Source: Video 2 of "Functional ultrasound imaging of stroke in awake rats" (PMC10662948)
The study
The authors use functional ultrasound to follow brain blood volume in awake, head-fixed adult male Sprague-Dawley rats before and after a stroke made by putting ferric chloride on the distal branch of the left middle cerebral artery.

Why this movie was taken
It shows responses to whisker stimulation before and 3 h after stroke onset. A motorised comb deflects the left and right whisker pads alternately (5 Hz, about 20°, 5 s; 80 s from start to start for the same pad). The view is one coronal brain section, brain surface at the top, in a plane chosen to include whisker-related cortex and thalamus on both sides. Grey is the microDoppler image of blood vessels; the black-red-yellow-white overlay is change in relative cerebral blood volume (ΔrCBV, colour bar 2 to 12%), an indirect proxy for neuronal activity. Images were acquired at 1.25 Hz; a min/sec clock is printed. The movie opens with a title card. There is no scale bar, and the last frame has no left/right label. How the pre- and post-stroke parts are arranged, and whether the clock restarts, is unsure.

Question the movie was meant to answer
Where and when does blood volume change with stimulation of each whisker pad, and does this differ between before and after the stroke?

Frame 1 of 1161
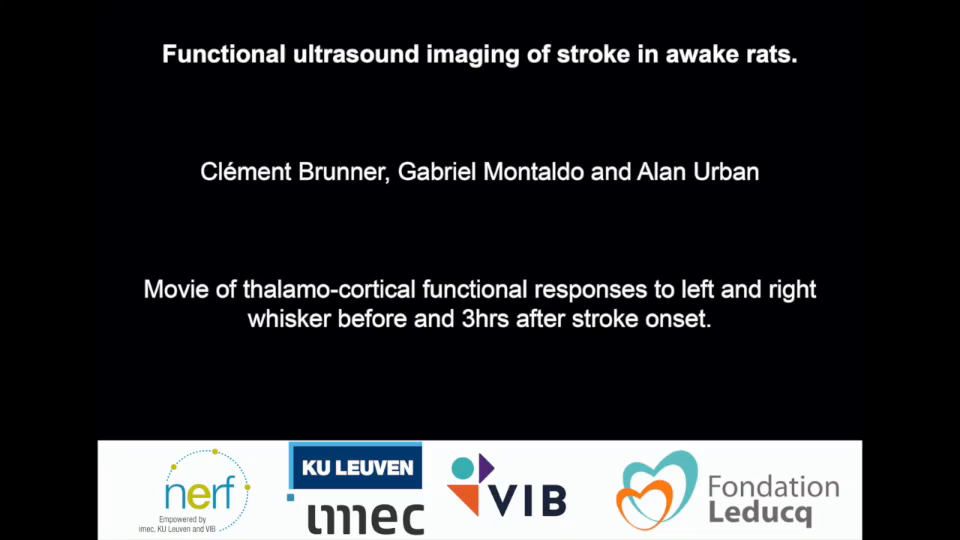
The whisker pathway of an awake rat carries touch from the face to the opposite side of the brain. Whisker deflection excites trigeminal afferents, whose brainstem targets send axons across the midline to the ventral posteromedial and posterior thalamic nuclei, and these drive the barrel field of the somatosensory cortex. Cortex also projects back to thalamus, so losing one can alter the other. Where neurons fire, signals from them, interneurons and probably astrocytes relax arteriolar smooth muscle and capillary pericytes, and local blood volume rises over a second or so, peaking within several seconds. ΔrCBV reports this vascular step, so a missing response could mean silent neurons, vessels that cannot dilate, or both.

Ferric chloride damages endothelium and triggers a platelet- and fibrin-rich clot. Placed on the distal left middle cerebral artery, it should starve left cortex, which serves the right whiskers, while the thalamus, fed mainly by posterior cerebral branches, should stay perfused. The left pad, reporting to the right hemisphere, is a within-animal comparison, though not a perfectly independent one.

No brain is shown yet: the opening card only announces thalamo-cortical responses to left and right whiskers before and 3 h after stroke onset, so the physiological state cannot be judged.

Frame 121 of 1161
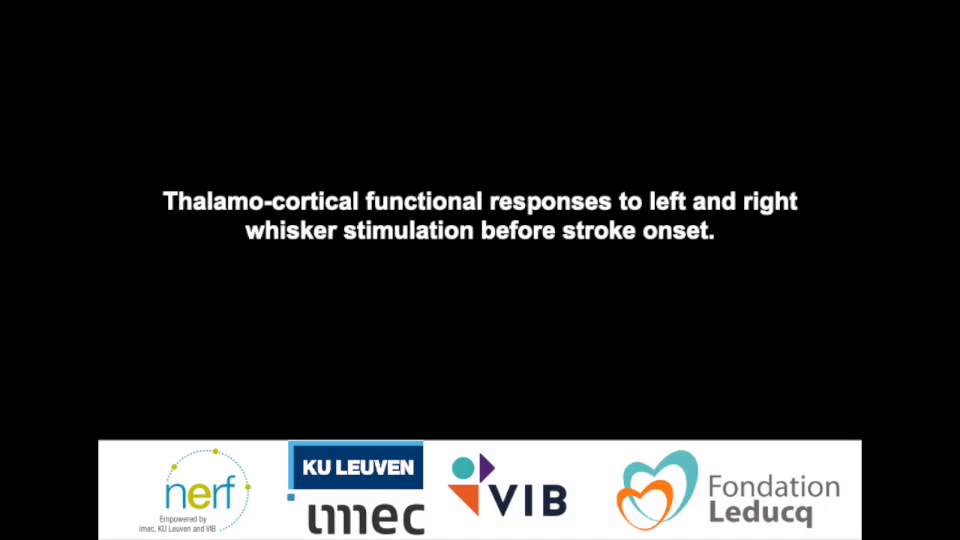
The brain about to be shown is the intact one: a new card announces left and right whisker responses before stroke onset, so the pre-stroke and post-stroke recordings are presumably shown one after the other rather than side by side. No tissue has appeared yet, so nothing can be said about blood volume.

In this state both middle cerebral arteries should be open, and each hemisphere acts as a control for the other. If the crossed pathway and its vessels are healthy, each pad should raise ΔrCBV in the opposite barrel cortex and, probably more weakly, in the opposite somatosensory thalamus, then let it fall back well before the next stimulus. Any left-right asymmetry seen here would reflect the animal, the comb or the slice plane rather than ischaemia, and would have to be allowed for when judging the response at 3 h.

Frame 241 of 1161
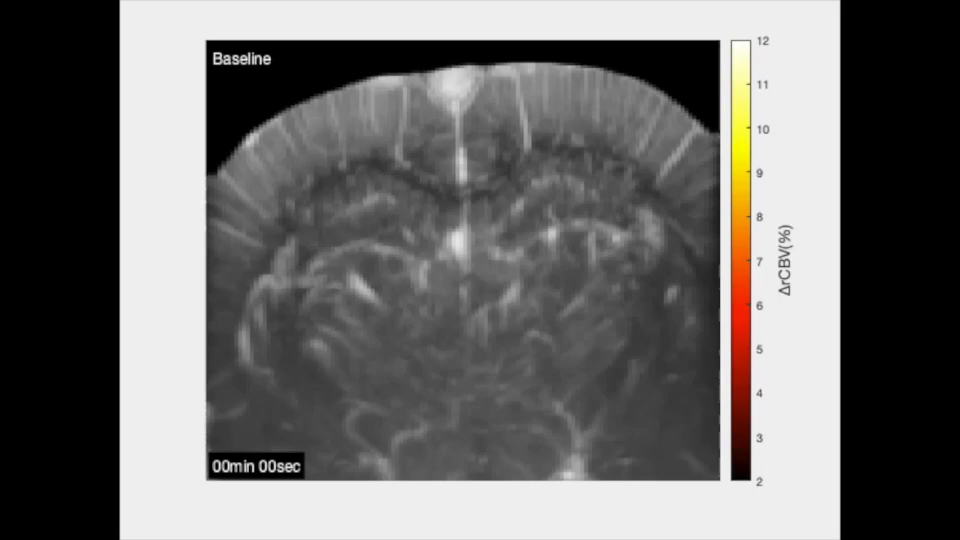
The rat's brain is at rest and perfused on both sides before any whisker is touched: the clock reads zero, the label says Baseline, and no region carries a ΔrCBV overlay. Neurons are not silent here. Ongoing activity sets resting vascular tone, and any fluctuation below the 2% floor of the scale would stay hidden.

Moving red cells make the contrast. They trace closely spaced vessels diving through the cortical thickness in both hemispheres, probably penetrating arterioles and ascending venules, the former being the supply that a distal middle cerebral clot would cut. The large midline vessel at the surface is probably the superior sagittal sinus. Under the sparsely perfused band of corpus callosum lie the curved hippocampal vessels, then the finer thalamic network. These deep vessels do not mirror each other exactly, probably because the slice is slightly tilted, so modest left-right differences in later responses need not be functional.

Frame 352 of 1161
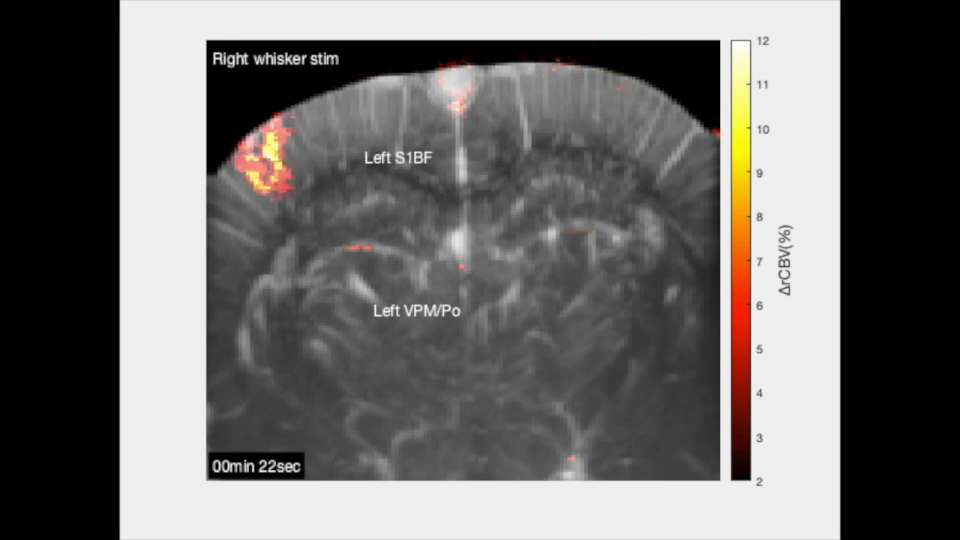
The intact left barrel cortex (S1BF) is answering the right whiskers. Touch is labelled from 20 s with no barrel patch, but by 22 s blood volume has risen by roughly 4 to 8% in a compact lateral patch spanning most of the cortical depth. The right barrel field stays quiet, which fits a crossed pathway rather than a whole-brain rise from arousal. Thalamic input probably excites layer 4 and then the layers above and below, while dilation spreads along penetrating arterioles, so the strongest zones may follow vessels as much as the most active neurons.

The left VPM/Po is labelled but shows no response yet; its relay neurons may be firing with a vascular change too small to display.

About a second after touch begins, and before cortex responds, the curved hippocampal vessels of both hemispheres, the midline sinus and the brain edge brighten together for about a second, then fade. That points to a small startle movement, perhaps with arousal, rather than blood feeding or draining the active tissue. The left hippocampal streak that remains is its fading trace.

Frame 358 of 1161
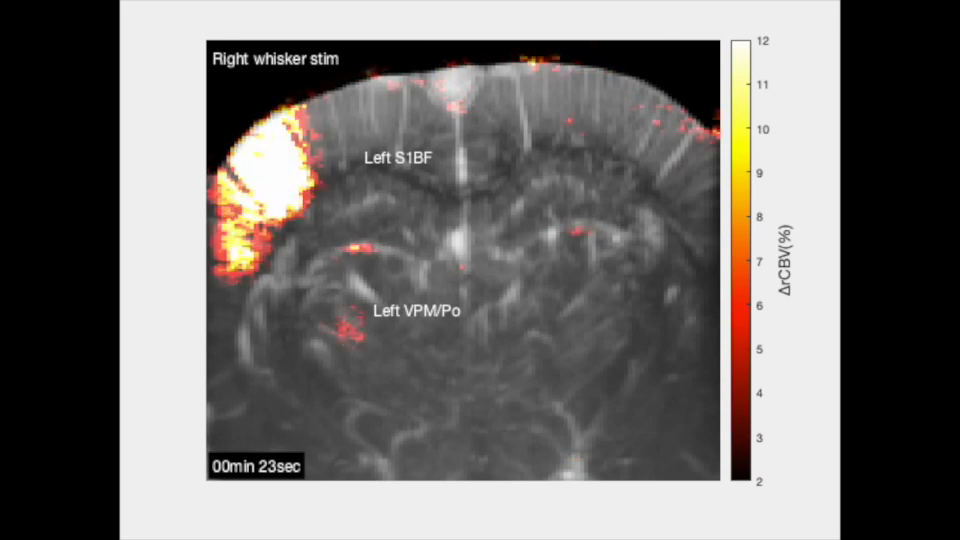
The left whisker pathway is now engaged at both levels. Within about a second the barrel cortex goes from a 4 to 8% rise to the top of the scale across most of its depth. The overlay adds to the grey vessel image and looks saturated from about 11%, so the true peak is hidden. Such steep recruitment suggests that many penetrating arterioles are dilating together and filling the capillary bed. One slanting strip, probably a large vessel, lags behind.

A separate focus appears deeper along the lateral cortex, then joins the barrel patch. Secondary somatosensory cortex, which receives barrel and thalamic input, is the likely source, although comb noise driving auditory cortex is possible.

Left VPM/Po now shows a small rise of about 4 to 5%. It crosses the cutoff after cortex although its neurons fire first, so this order probably reflects a smaller vascular response.

The right hemisphere has no comparable patch. Weak flecks in its lateral cortex come with lingering brightening of both hippocampal vessels and the brain edge, so slight movement is the simpler explanation.

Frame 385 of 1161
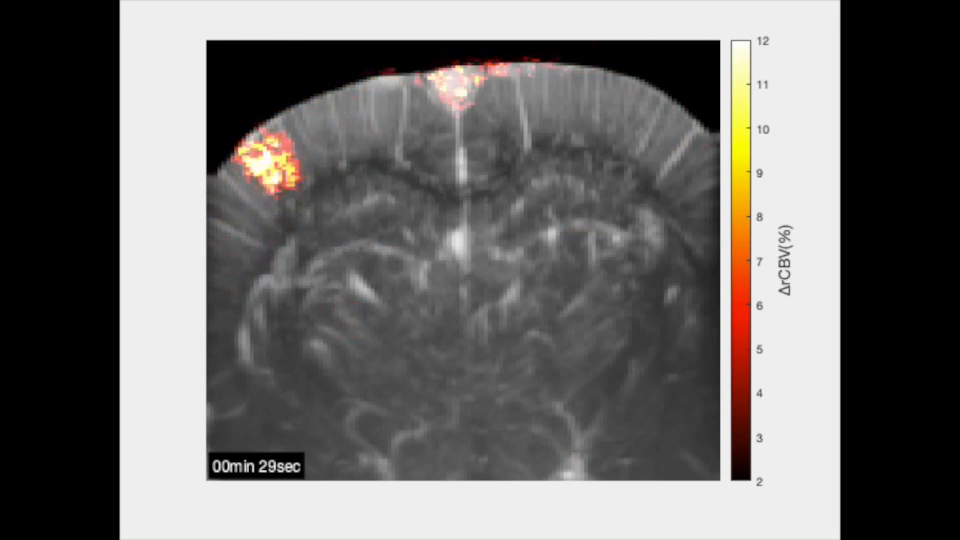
The left whisker pathway is relaxing after the touch ends. Stimulation is still labelled at 24 s and over by 25 s, yet the barrel cortex stays at the top of the scale to about 27 s and VPM/Po is fullest at 26 s, reaching about 6 to 7%. Firing driven by the comb should stop within a fraction of a second, so this lag is probably vascular: arteriolar muscle regains tone, and capillaries and venules empty, over seconds.

A weaker rise spreads medially into neighbouring cortex at 24 to 26 s, through horizontal axons or dilation conducted along vessels, then vanishes first. The deeper lateral focus separates from the barrel patch as it fades, supporting a distinct area. It and VPM/Po clear by 29 s, leaving a shrinking barrel core.

The weakest sustained overlay is near 4%, so the effective cutoff probably exceeds the 2% I assumed, and "cleared" tissue may still be elevated. The new sinus signal could be venous outflow, but accompanying edge flecks suggest movement.

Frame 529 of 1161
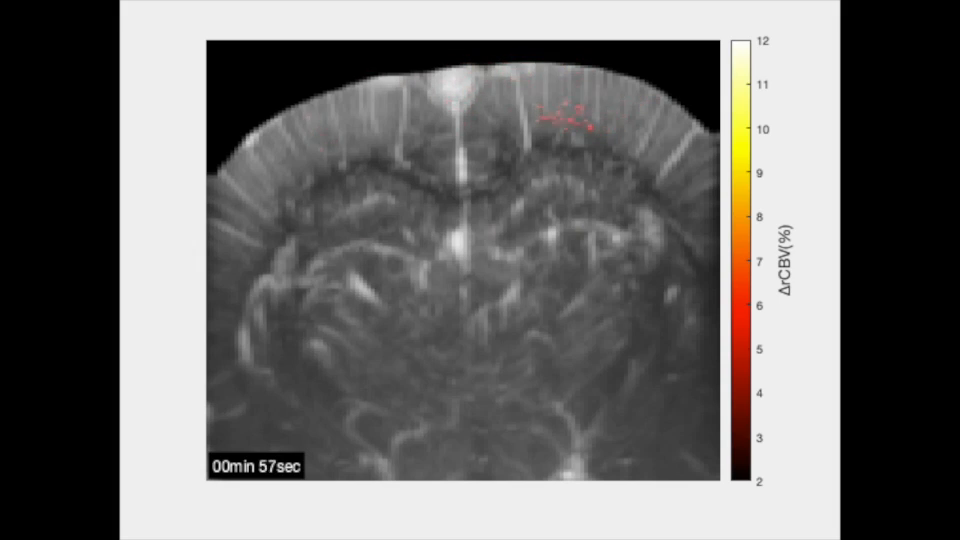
The left barrel cortex returns to rest about 12 s after touch ends, but not smoothly. Its active patch shrinks to a low at about 30 s, widens by about half to a second maximum at 32 s with a core near 7%, then breaks into weak fragments near 4% at 34 s and is gone by 37 s. In other awake rats, blood volume oscillates during 5 Hz whisker pad stimulation without matching changes in neuronal firing [PMC3556776], so arteriolar tone overshooting and rebounding is a likely cause. Movement could contribute to the low, because the sinus and brain edge still flicker then; their fading by 32 s, before the barrel remnant, argues against venous outflow. A later undershoot could not be seen, because the overlay shows only increases.

With no stimulus, sparse weak rises appear in right cortex at about 44 to 45 s, from lateral cortex medially, and at about 56 to 58 s, well medial to the barrel field. Both come with sinus flicker and the second also with edge brightening, so a posture change in this awake rat, with or without real cortical activity, is the likeliest source. Their timing argues against a left-whisker response, which the protocol would put near 60 s.

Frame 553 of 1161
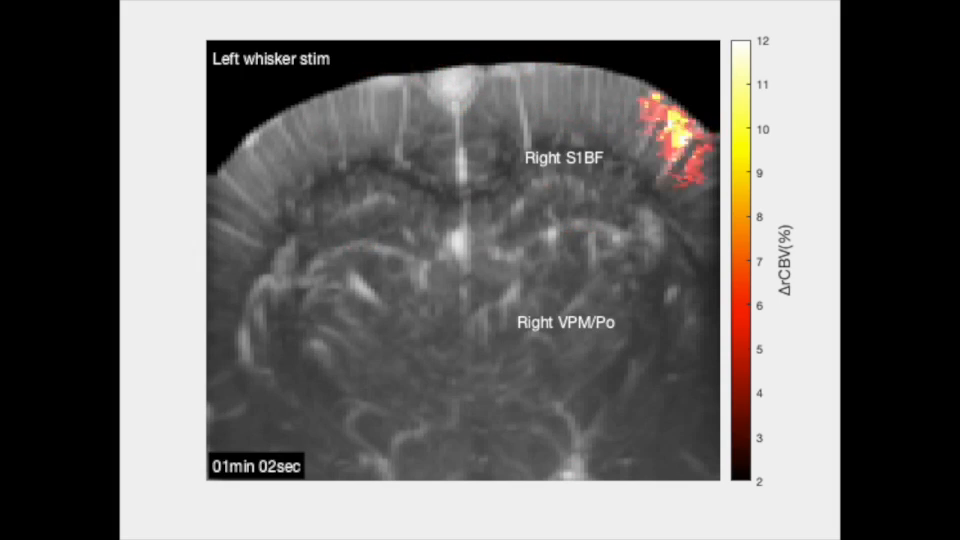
The intact right barrel cortex now answers the left whiskers, the mirror of the earlier response. Touch begins at about 60 s, no barrel patch shows at 61 s, and by 62 s blood volume has risen about 4 to 8%, slightly more in the core, across most of the cortical depth. Left barrel cortex stays quiet, so both crossed pathways and their vessels work before the stroke. The delay is probably mostly arteriolar, since spikes reach cortex within tens of milliseconds. The oblique large vessel again lags, perhaps because its big resting volume makes the fractional rise small. Right VPM/Po remains below the cutoff, as its left counterpart initially did.

At stimulus onset, both hippocampal vessels, the sinus and the brain edge brighten together, then largely fade before cortex responds. The same sequence opened the right-pad trial, which favours a small startle movement, perhaps with arousal, at the start of each touch. The medial cortical rise had gone by 59 s, so it was a passing fluctuation that ended before touch.

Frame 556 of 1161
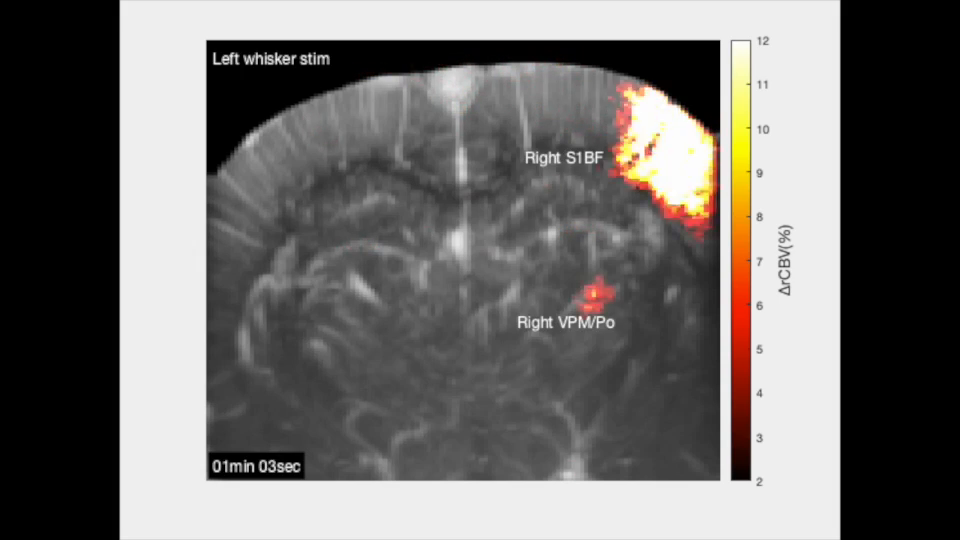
The right whisker pathway is now engaged in both thalamus and cortex, repeating the sequence seen on the left. Within about a second the right barrel cortex climbs from a 4 to 8% rise to the top of the scale through most of its depth, while the active territory widens medially and down the lateral cortex. Many arterioles are probably dilating at once, with horizontal axons and conducted dilation recruiting the fringe. The lateral oblique strip that lagged has filled, leaving a smaller slanting gap medially, so its lag was a delay rather than a failure to respond.

Right VPM/Po crosses the cutoff after cortex and grows to about 4 to 6%, again consistent with a smaller vascular response despite earlier firing. The left hemisphere stays below the cutoff.

The deeper cortical extension is continuous with the barrel patch, with no separate focus like the left one. Secondary somatosensory cortex may be merged with it or lie beyond the cropped lateral edge, so this asymmetry need not be functional.

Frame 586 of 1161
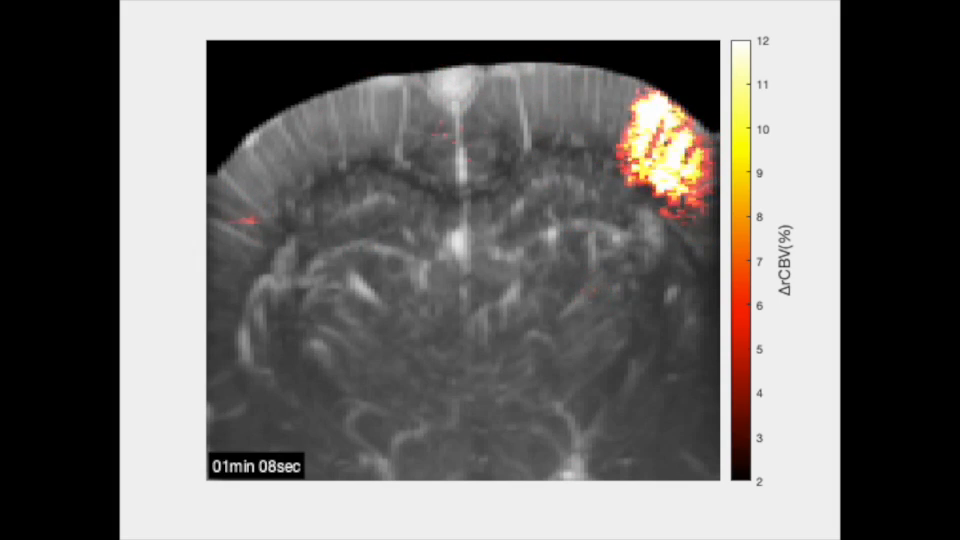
The right whisker pathway peaks and then begins to relax, as the left did. At 64 s, with touch still on, barrel cortex is at the top of the scale through its full depth, and a weaker fringe spreads medially; VPM/Po reaches about 7 to 8% at its core from 64 to 66 s. Stimulation is no longer labelled from 65 s. The fringe goes first, VPM/Po has almost cleared by 68 s, and barrel cortex shrinks more slowly, probably as arterioles regain tone ahead of capillary and venous emptying.

Several slanting gaps open within the barrel patch as it fades, like those that filled last. Large vessels probably show smaller fractional changes, so they cross the cutoff late and drop below it early.

The left hemisphere is no longer silent: lateral cortex rises weakly, near 4%, for about 1.5 s around 64 s, at the depth where the separate left focus appeared during right-pad touch. Ipsilateral secondary somatosensory activity through callosal axons is possible, as are comb noise or movement. A thin streak there at 68 s is too weak to interpret.

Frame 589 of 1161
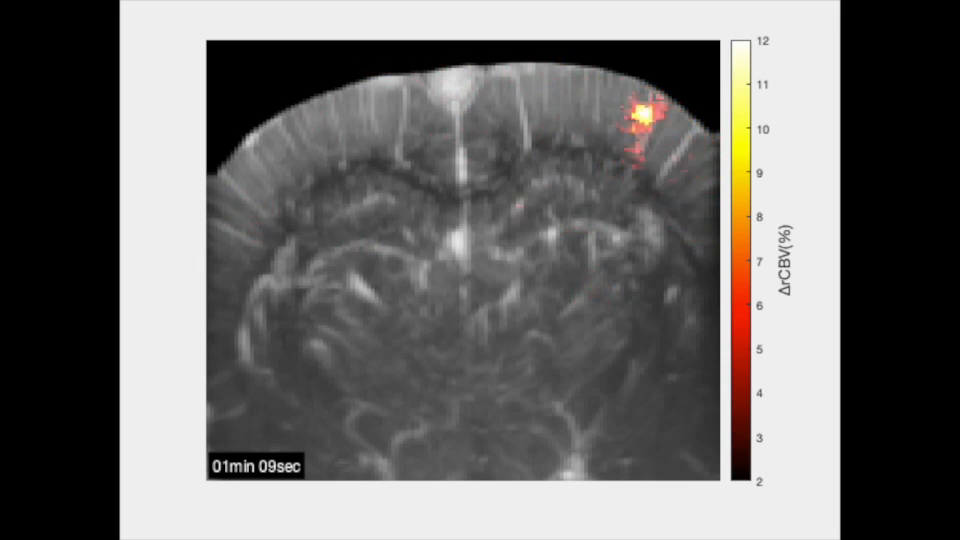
The right barrel cortex loses most of its extra blood in about a second, some 4 to 5 s after touch ended. Territory largely at 6% or more at 68 s, with parts still near the top of the scale, falls below the cutoff by late in the 69th second, deep and lateral parts included. What survives is a small core in the upper cortex, still near 10%, with a weak column of about 4 to 5% beneath it, probably along a penetrating arteriole or ascending venule.

This is much steeper than the slow shrinkage of the preceding seconds. Arterioles over most of the field probably regained tone together, though such an abrupt drop could also include movement or noise, and whether it lasts cannot be judged yet. The superficial core may be venules still draining towards the pia, or lingering upper-layer activity. The left barrel field emptied more gradually, over about 3 s, and kept a mid-depth patch, so the shape of recovery differs between intact hemispheres in these single trials.

VPM/Po is now essentially below the cutoff, and the faint left lateral streak has gone.

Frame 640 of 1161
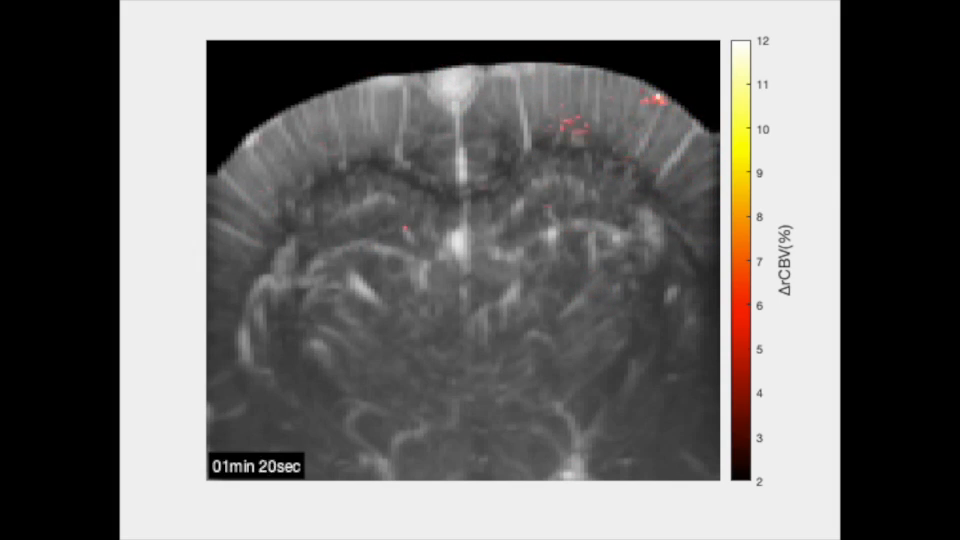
The right barrel cortex returns towards rest, but not in one smooth fall. Blood volume is below the cutoff at about 71 s, rises again from 72 s to a peak at 73 s through the cortical depth, mostly 4 to 8% with a core near 10%, shrinks through 74 s, leaves a weak superficial remnant at 75 s and has gone by 76 s. The steep drop at 69 s was therefore the entry to a brief dip in a slower decline.

No stimulus is labelled during the rebound. Left barrel cortex after right-pad touch showed a shallower low and second rise at similar delays, about 5 to 6 s and 7 to 8 s after touch ended. Rebounding arteriolar tone is a likely cause, since blood volume oscillates in awake rats during 5 Hz whisker pad stimulation without matching changes in neuronal firing [PMC3556776]. The pad touching the comb is another. A fleck at the brain edge and on a left hippocampal vessel at 73 s suggests slight movement, but movement alone would not restrict such a rise to the barrel field. VPM/Po stays silent, though a weak thalamic response could be hidden.

A small superficial barrel focus reappears at about 79 to 80 s, and a sparse medial cortical rise at 80 s, like the earlier unstimulated ones.

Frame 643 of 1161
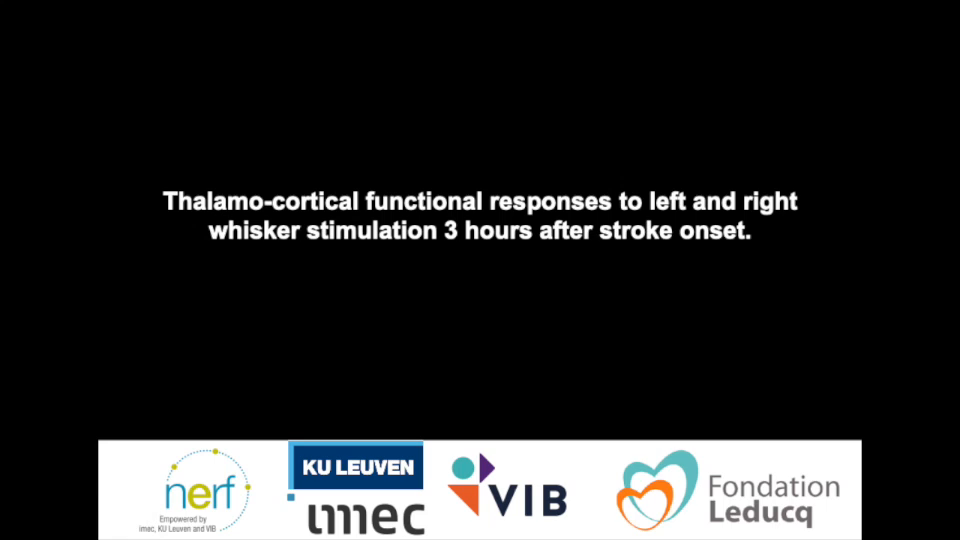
The rat's brain now moves from intact to three hours after stroke onset. The new card confirms that the two recordings run one after the other, but no post-stroke tissue is visible yet. The intact brain leaves a clear reference: each pad drove the opposite barrel cortex to the scale ceiling and, more weakly, the opposite VPM/Po.

By three hours, in other strokes, neurons in the poorly perfused core have often lost ion gradients, while collaterals may keep surrounding cortex alive but electrically quiet. Spreading depolarisations can also leave vessels constricted or unresponsive. A lost left barrel response to the right whiskers would therefore not separate silent neurons from failed dilation; thinned vessels in the grey image would point to lost supply. A weakened left VPM/Po with preserved vessels would suggest lost corticothalamic drive rather than thalamic ischaemia. With one pre-stroke trial shown per pad, small differences will mean little.

